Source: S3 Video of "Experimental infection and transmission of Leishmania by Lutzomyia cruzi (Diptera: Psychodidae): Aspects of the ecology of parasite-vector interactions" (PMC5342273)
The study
The authors let laboratory-reared female Lu. cruzi take blood from dogs naturally infected with Leishmania infantum or from hamsters experimentally infected with Leishmania amazonensis (strain IFLA/BR/1967/PH8). They then followed survival, egg-laying and the state of the gut, and tested whether the flies could pass on parasites.

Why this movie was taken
It is part of the microscopic examination of fly guts on successive days after the blood meal. The fly belongs to the L. amazonensis group and was examined on day 5 after feeding ("xenodiagnosis"). Flies were kept at 27 to 28°C. The gut was dissected out and viewed by optical microscopy, with a stated magnification of 400×. No fluorescent marker is described; staining, when done, came after this examination. Single view, opening with a title card. Frame interval and scale are not given, and no clock or scale bar is seen in the frames supplied.

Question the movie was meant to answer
Are there flagellated parasites in the dissected gut at this time, and if so where, how many, and what do they look like and how do they move?

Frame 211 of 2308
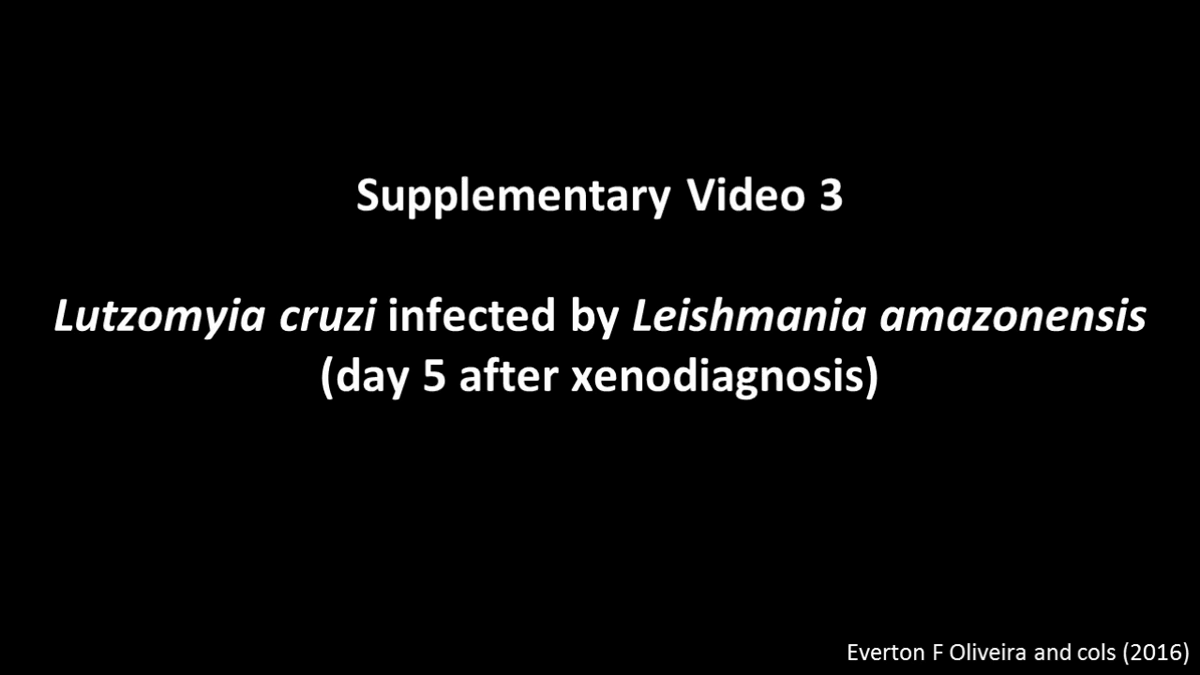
A female sand fly gut five days after an infectious blood meal is the habitat under study, and *Leishmania amazonensis* is its potential occupant. In competent sand flies, amastigotes swallowed inside host macrophages transform into flagellated promastigotes within the blood meal, which the midgut epithelium encloses in a chitin-containing peritrophic matrix. The parasites must survive digestive proteases, escape as that matrix breaks down, and hold on to midgut microvilli when the fly defecates the blood remnants. Lipophosphoglycan mediates that grip in specific vectors such as *Phlebotomus papatasi*, but is not required in flies experimentally permissive for several *Leishmania* species (PMC3533922). Survivors multiply, move forward to the thoracic midgut and stomodeal valve, and eventually yield slender, fast-swimming metacyclics that can be transmitted by bite.

Day 5 is informative because at 27 to 28°C blood digestion is usually finished or nearly so; living promastigotes now would suggest establishment rather than brief survival in the blood. Each promastigote pulls itself along by a flagellum at its front end, so motility would also show that the cells are alive.

No gut or parasite is visible yet: this frame is a title card that calls the fly infected by *L. amazonensis* on day 5 after xenodiagnosis. That is the authors' label; the parasites' presence, location, density, form and movement remain to be seen.

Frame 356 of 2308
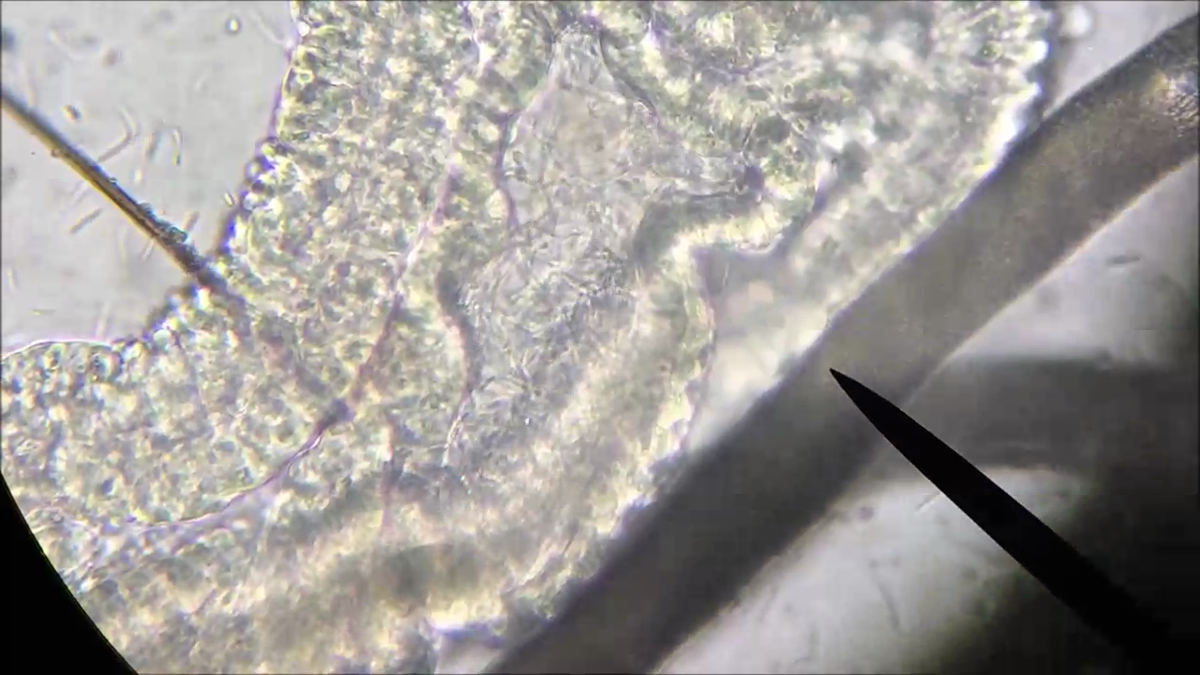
The dissected gut holds a dense population of slender cells, most likely *L. amazonensis* promastigotes, packed into a pale lumen between folds of thick, granular wall tissue. Their tangled texture shifts from moment to moment, while the surrounding wall largely keeps its shape. No dark blood mass remains in this stretch, so these parasites have probably outlasted digestion and multiplied here.

Other slender, sometimes curved cells lie in the fluid outside the gut, probably released through tears made in dissection rather than by natural migration. They change position and orientation while neighbouring specks stay put, which favours active swimming over fluid flow. Flagella are not clearly resolved, so their identity rests on shape, movement and the authors' label; elongate bacteria are a less likely alternative.

The smooth brownish tubes alongside are probably Malpighian tubules. They hint at a posterior midgut location, but dissection can displace them, and attachment to the epithelium cannot be judged.

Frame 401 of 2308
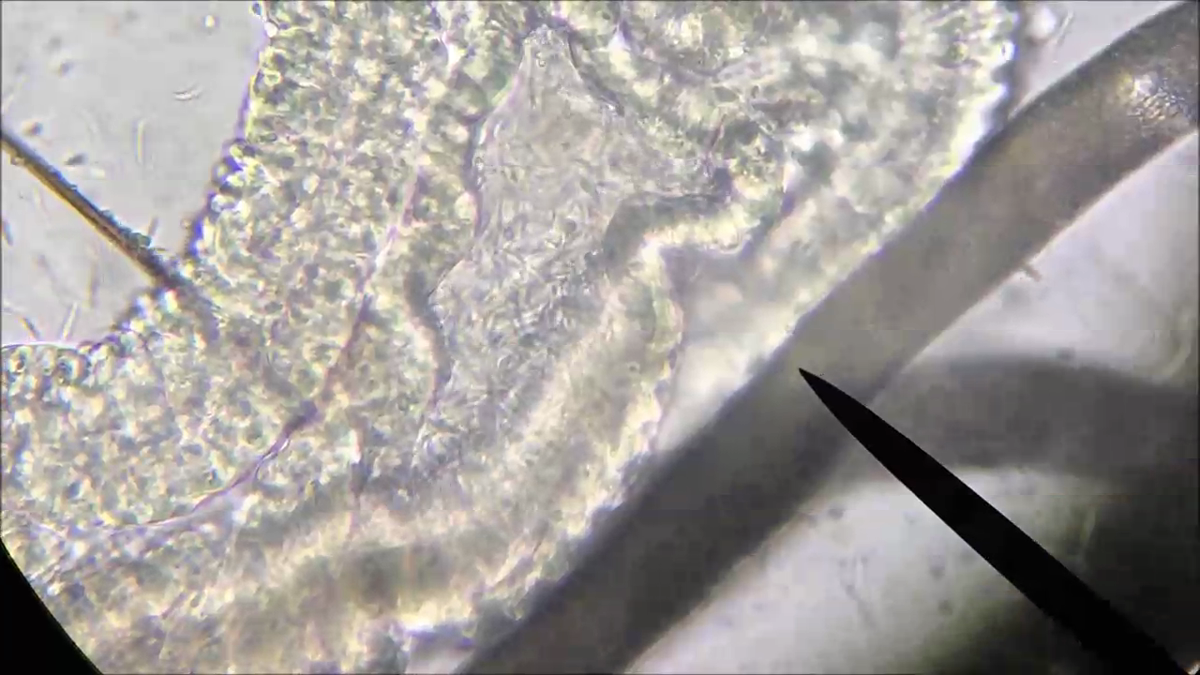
The promastigotes, as they most likely are, keep moving in the gut lumen without any squeezing by the gut itself. Their tangled pattern keeps rearranging while the folds on either side hold their form, which argues against peristalsis as the driver. The crowd stays within the same pocket, so the cells appear to jostle in place rather than stream forward. Crowding could explain this, as could flagellar anchorage to the wall, but neither can be resolved here.

In the fluid beyond the tubule, one free cell lies lengthwise, then appears short and dark, probably because it has tipped toward the viewer. What is probably the same cell next lies flat again and ends up against the tubule's edge, while nearby specks hold their places. This fits active swimming with reorientation. In cultured *Leishmania*, waves running from flagellar tip to base pull the cell forward, and reversed, asymmetric beats turn it. The flagellum remains unresolved, so the beat itself is inferred.

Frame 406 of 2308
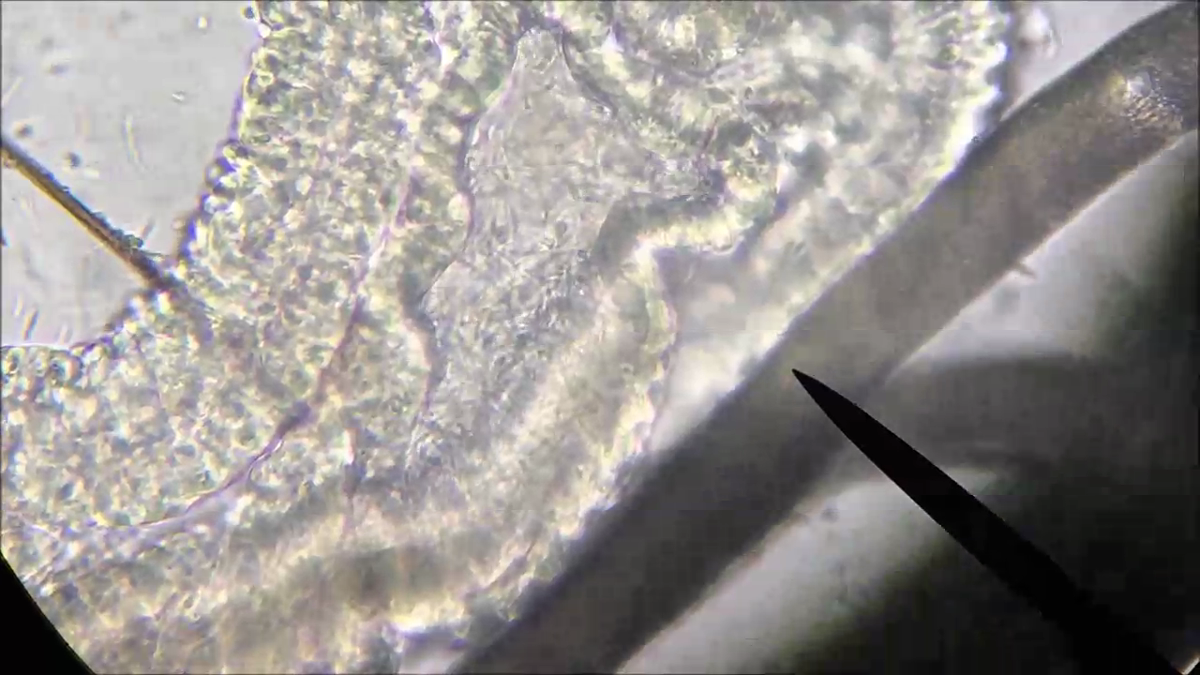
The gut did not visibly change over these few frames. The wall folds, the lumen pocket and the neighbouring tubules shift slightly together, so this is not a contraction, and the darkening around the outer tubule comes from uneven lighting, not from anything the tubule is secreting. The presumed promastigotes still fill the same pocket, with only fine changes in their tangle, so there is no sign of them dispersing or moving along the gut.

In the fluid, the slender body at the tubule's edge keeps the same place and angle relative to the tubule. If it is the cell that swam there, it has paused or become caught. *Leishmania* can attach to surfaces by the flagellum, but contact alone does not show that here, and a fixed fragment of tissue remains possible. On the other side of the gut, some free cells near the wall have changed position or apparent length, as expected if they are swimming and tilting.

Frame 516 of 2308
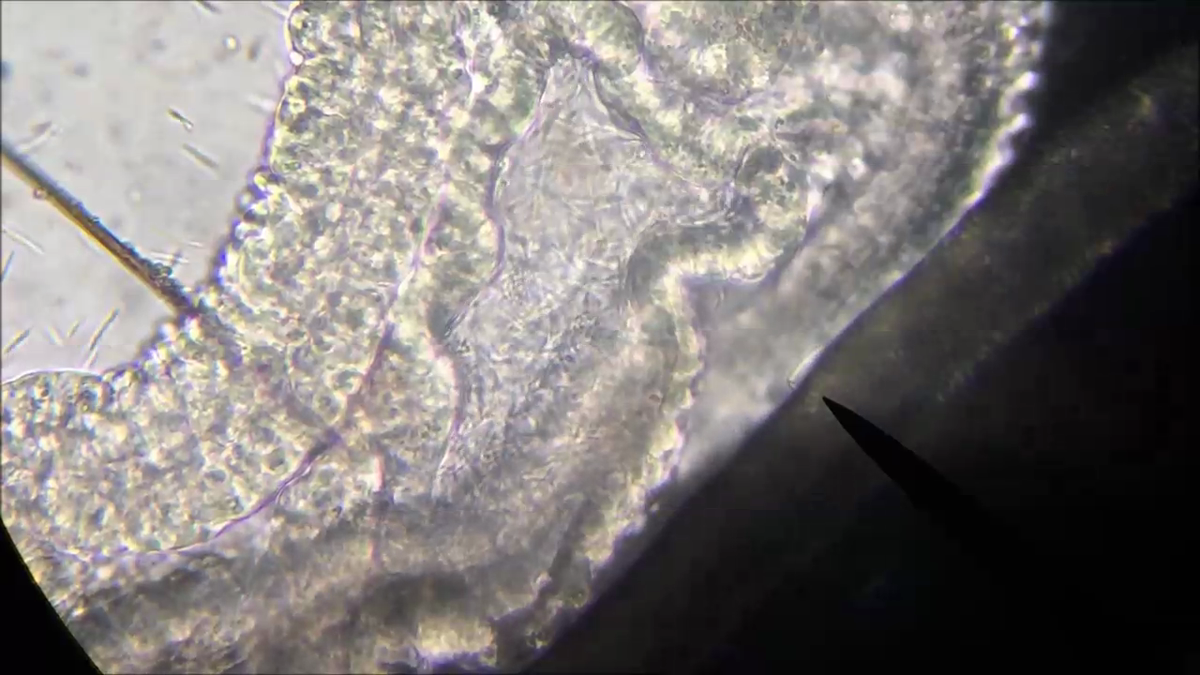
The presumed promastigotes remain confined to the same lumen pocket, and their crossing, elongate bodies keep changing arrangement while the flanking folds hold their form. This extends the earlier evidence for many motile cells jostling locally, with no wave of gut contraction or directed migration. The bodies look easier to distinguish partway through, but a focus change could explain that, so it does not show growth or a rise in numbers.

In the fluid on the open side of the gut, free slender cells shift among positions and angles. Two of them cross, turn together and then lie apart, each looking short and dark as it tips and long as it lies flat, while round droplets nearby stay put. Such individual turning is what living promastigotes would do and is hard to get from a current. Between the gut wall and the tubule, a round, refractile body holds its place and is probably a droplet or a bulging cell. Shadow now hides the fluid beyond the tubule, so the cell followed there earlier cannot be traced.

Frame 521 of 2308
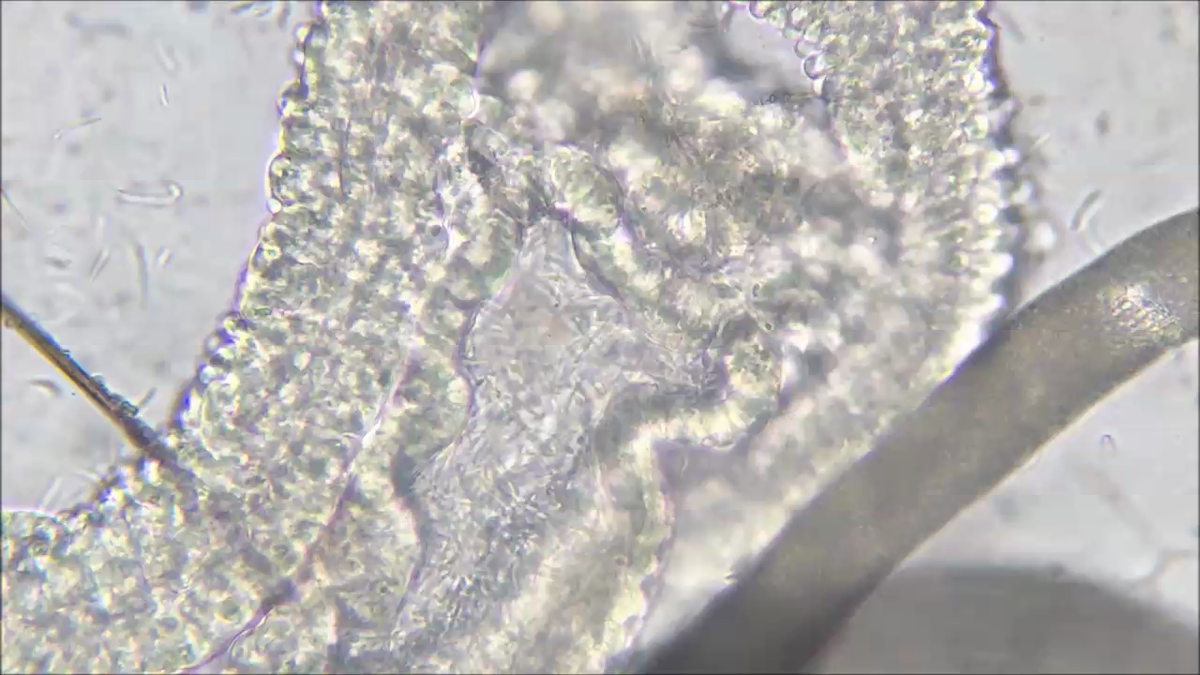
The gut and its presumed promastigotes show no physiological change that can be read from this interval. Gut, lumen pocket and tubule shift together while light abruptly returns, so the recording was probably cut or the slide moved. The same folds still enclose the pocket, and slender, crossing bodies still pack it, with the population extending down the lumen. The crowd has therefore neither emptied out nor visibly thinned.

The restored light shows narrow, sometimes bent cells in the fluid on both sides of the gut. Their spread fits parasites released by dissection and then swimming, but the break prevents matching any of them to earlier cells. One broader, hairpin-like outline could be a bent promastigote, two overlapping cells, or one cell lying against a round droplet.

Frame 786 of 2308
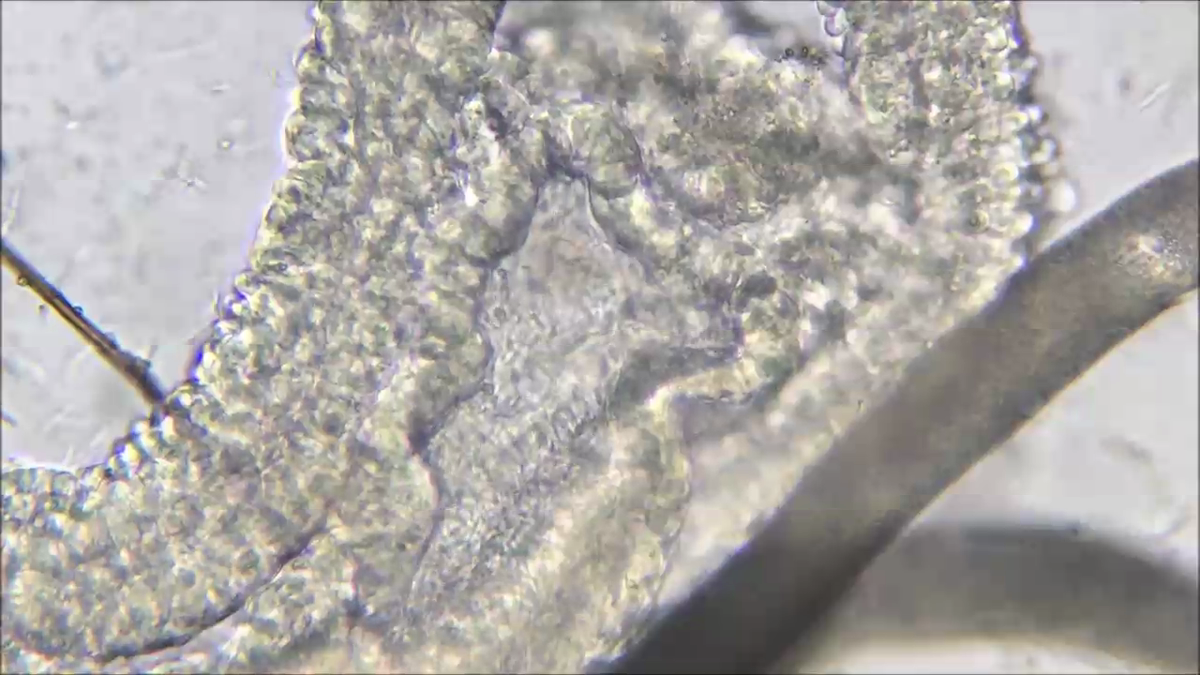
The free slender cells, presumably promastigotes, swim as well as wriggle, while the lumen crowd keeps rearranging between the same unmoving folds. Beside the gut's open flank, one cell can be followed as it tips up, lies flat, turns and travels about three body lengths along the wall over some 80 frames. A round droplet it passes stays where it was, so the cell is propelling itself. Its neighbours turn at other angles, which again rules out a common current.

Several cells in this fluid show a fine thread at one end of a thicker body. In one, a thread about as long as a cell body stays in line with a stout, curling body over several frames. These are probably the anterior flagella expected of promastigotes, although an overlapping thinner cell could mimic some of them, and the beat itself is too fast or fine to follow.

Beyond the tubule, a few narrow cells come and go at different angles, and by the end none is sharp there. Fewer sharp cells also remain on the other side, yet the gut outlines change contrast as the focus shifts, so this does not show death or departure.

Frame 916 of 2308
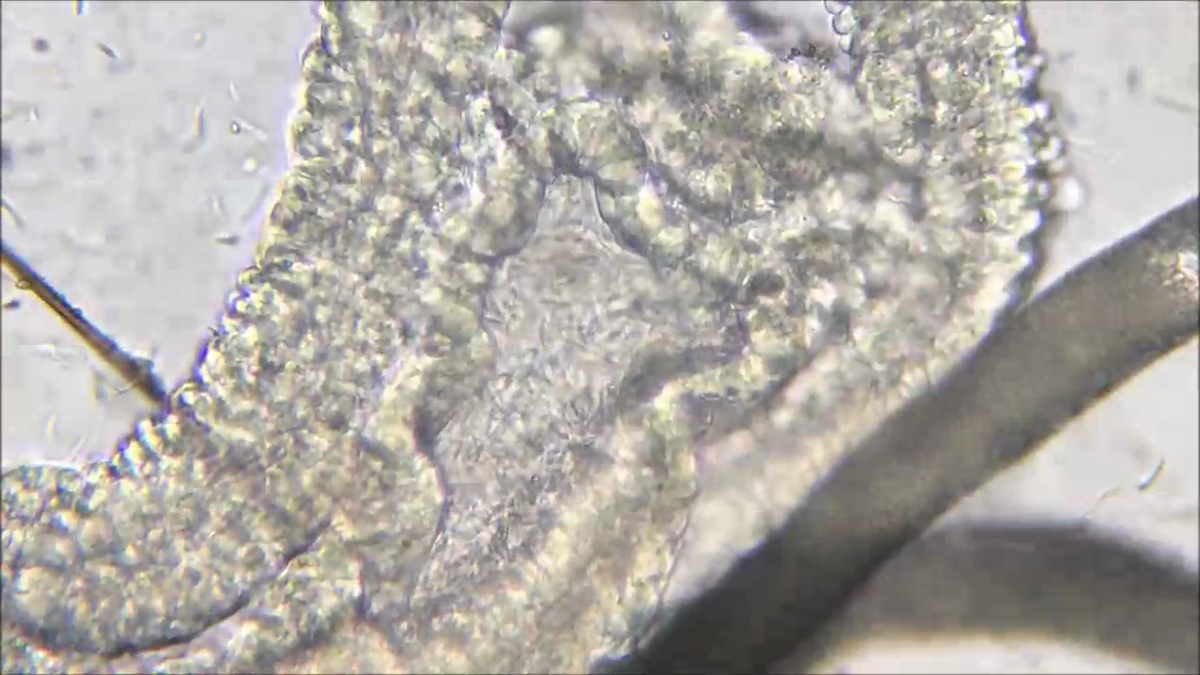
A free cell beyond the tubule, most likely a promastigote, appears to be turning in place rather than travelling. A blurred, curved body lies there at first; it then looks straighter, short and bent, and finally tilted, while staying in nearly the same spot. If this is one cell throughout, it is bending and reorienting with little net progress, in contrast to the cell that swam along the gut earlier. Near the end a second, thinner cell arrives: a short dark body appears at the edge of the outer tubule, then stretches out as a fine line pointing toward the first cell. It starts apart from the first cell, so it is not that cell's flagellum.

More slender and bent cells are sharp in the fluid on the gut's other side, but focus has shifted toward that plane, so they need not be new arrivals.

The lumen crowd still fills its pocket and its fine tangle keeps rearranging. The tubule slides slowly past the gut without changing width, probably passive drift in the mount rather than contraction.

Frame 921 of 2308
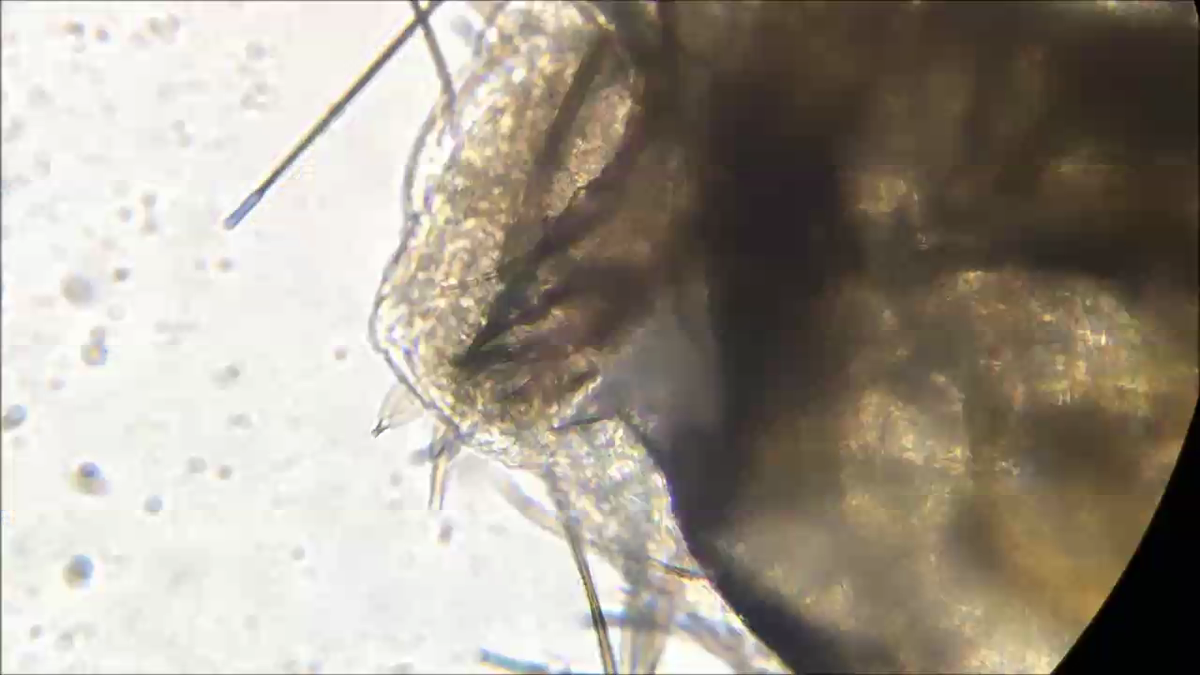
The parasites' story breaks off here, because the recording cuts to another part of the dissected fly, and nothing can be followed from the packed lumen. The new tissue is a granular lobe enclosed by a thin, clear, probably cuticular outline with long, stiff setae around it. It adjoins a much thicker, nearly opaque mass, so this is probably body wall with attached internal tissue rather than bare gut. Which body part it is, possibly the abdominal tip, cannot be settled yet. The mass's darkness may come from thickness and pigmented cuticle, so it should not be read as undigested blood.

The fluid beside it carries rounded, mostly blurred bodies, perhaps lipid droplets from damaged fat body, or air bubbles. No slender promastigote-like cells are evident. That does not show this region is parasite-free, since focus is poor, the magnification may differ, and cells inside thick tissue would be hidden.

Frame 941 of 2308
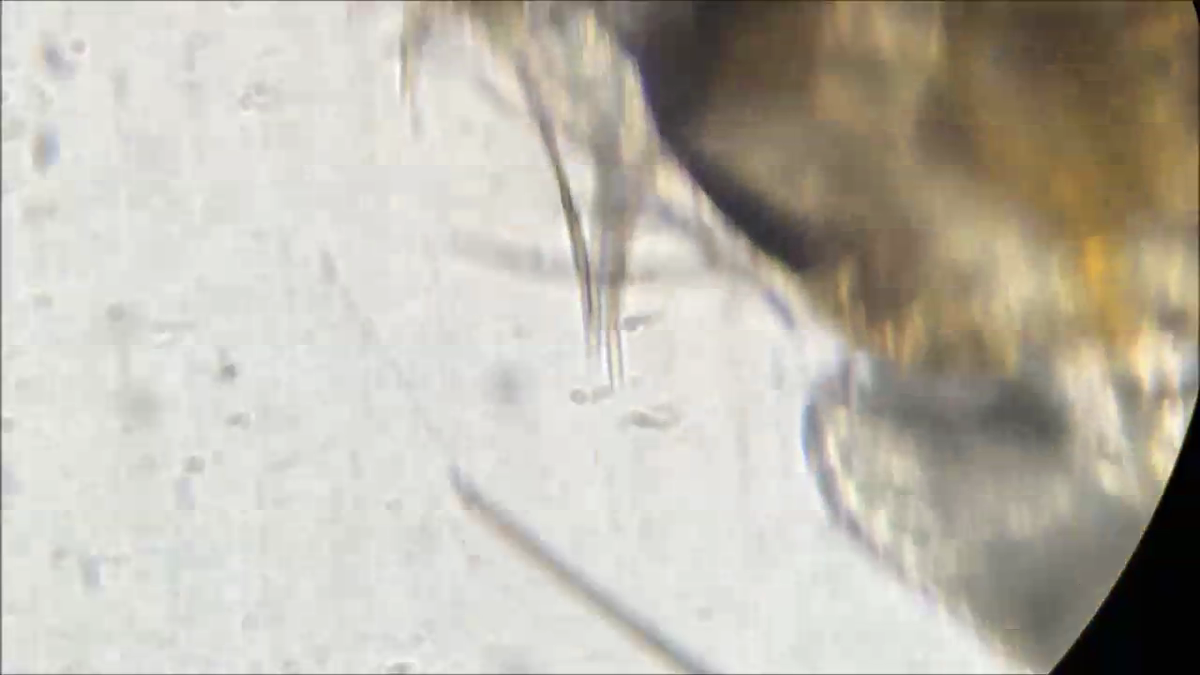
The fly tissue shows no movement of its own here. It holds still at first, then lobe, setae and opaque mass sweep past together, as expected when the slide is moved. The rounded bodies in the fluid keep their places during the still period, so they behave like passive droplets or debris rather than swimming parasites.

The shift brings in a second lobe with a clear, smooth edge beside the thick mass, which fits more body wall or an appendage base, though the part remains unidentified. Near the tips of the setae lie a few small bodies, some short and elongate and one rounded. They could be promastigotes spilled from the opened gut, since free slender cells lay around it earlier, but they look stubbier, and motion blur and brief exposure hide any flagellum or swimming. Tissue fragments are equally possible. Even if they are parasites, their position outside the fly would reflect dissection, not migration through the body.

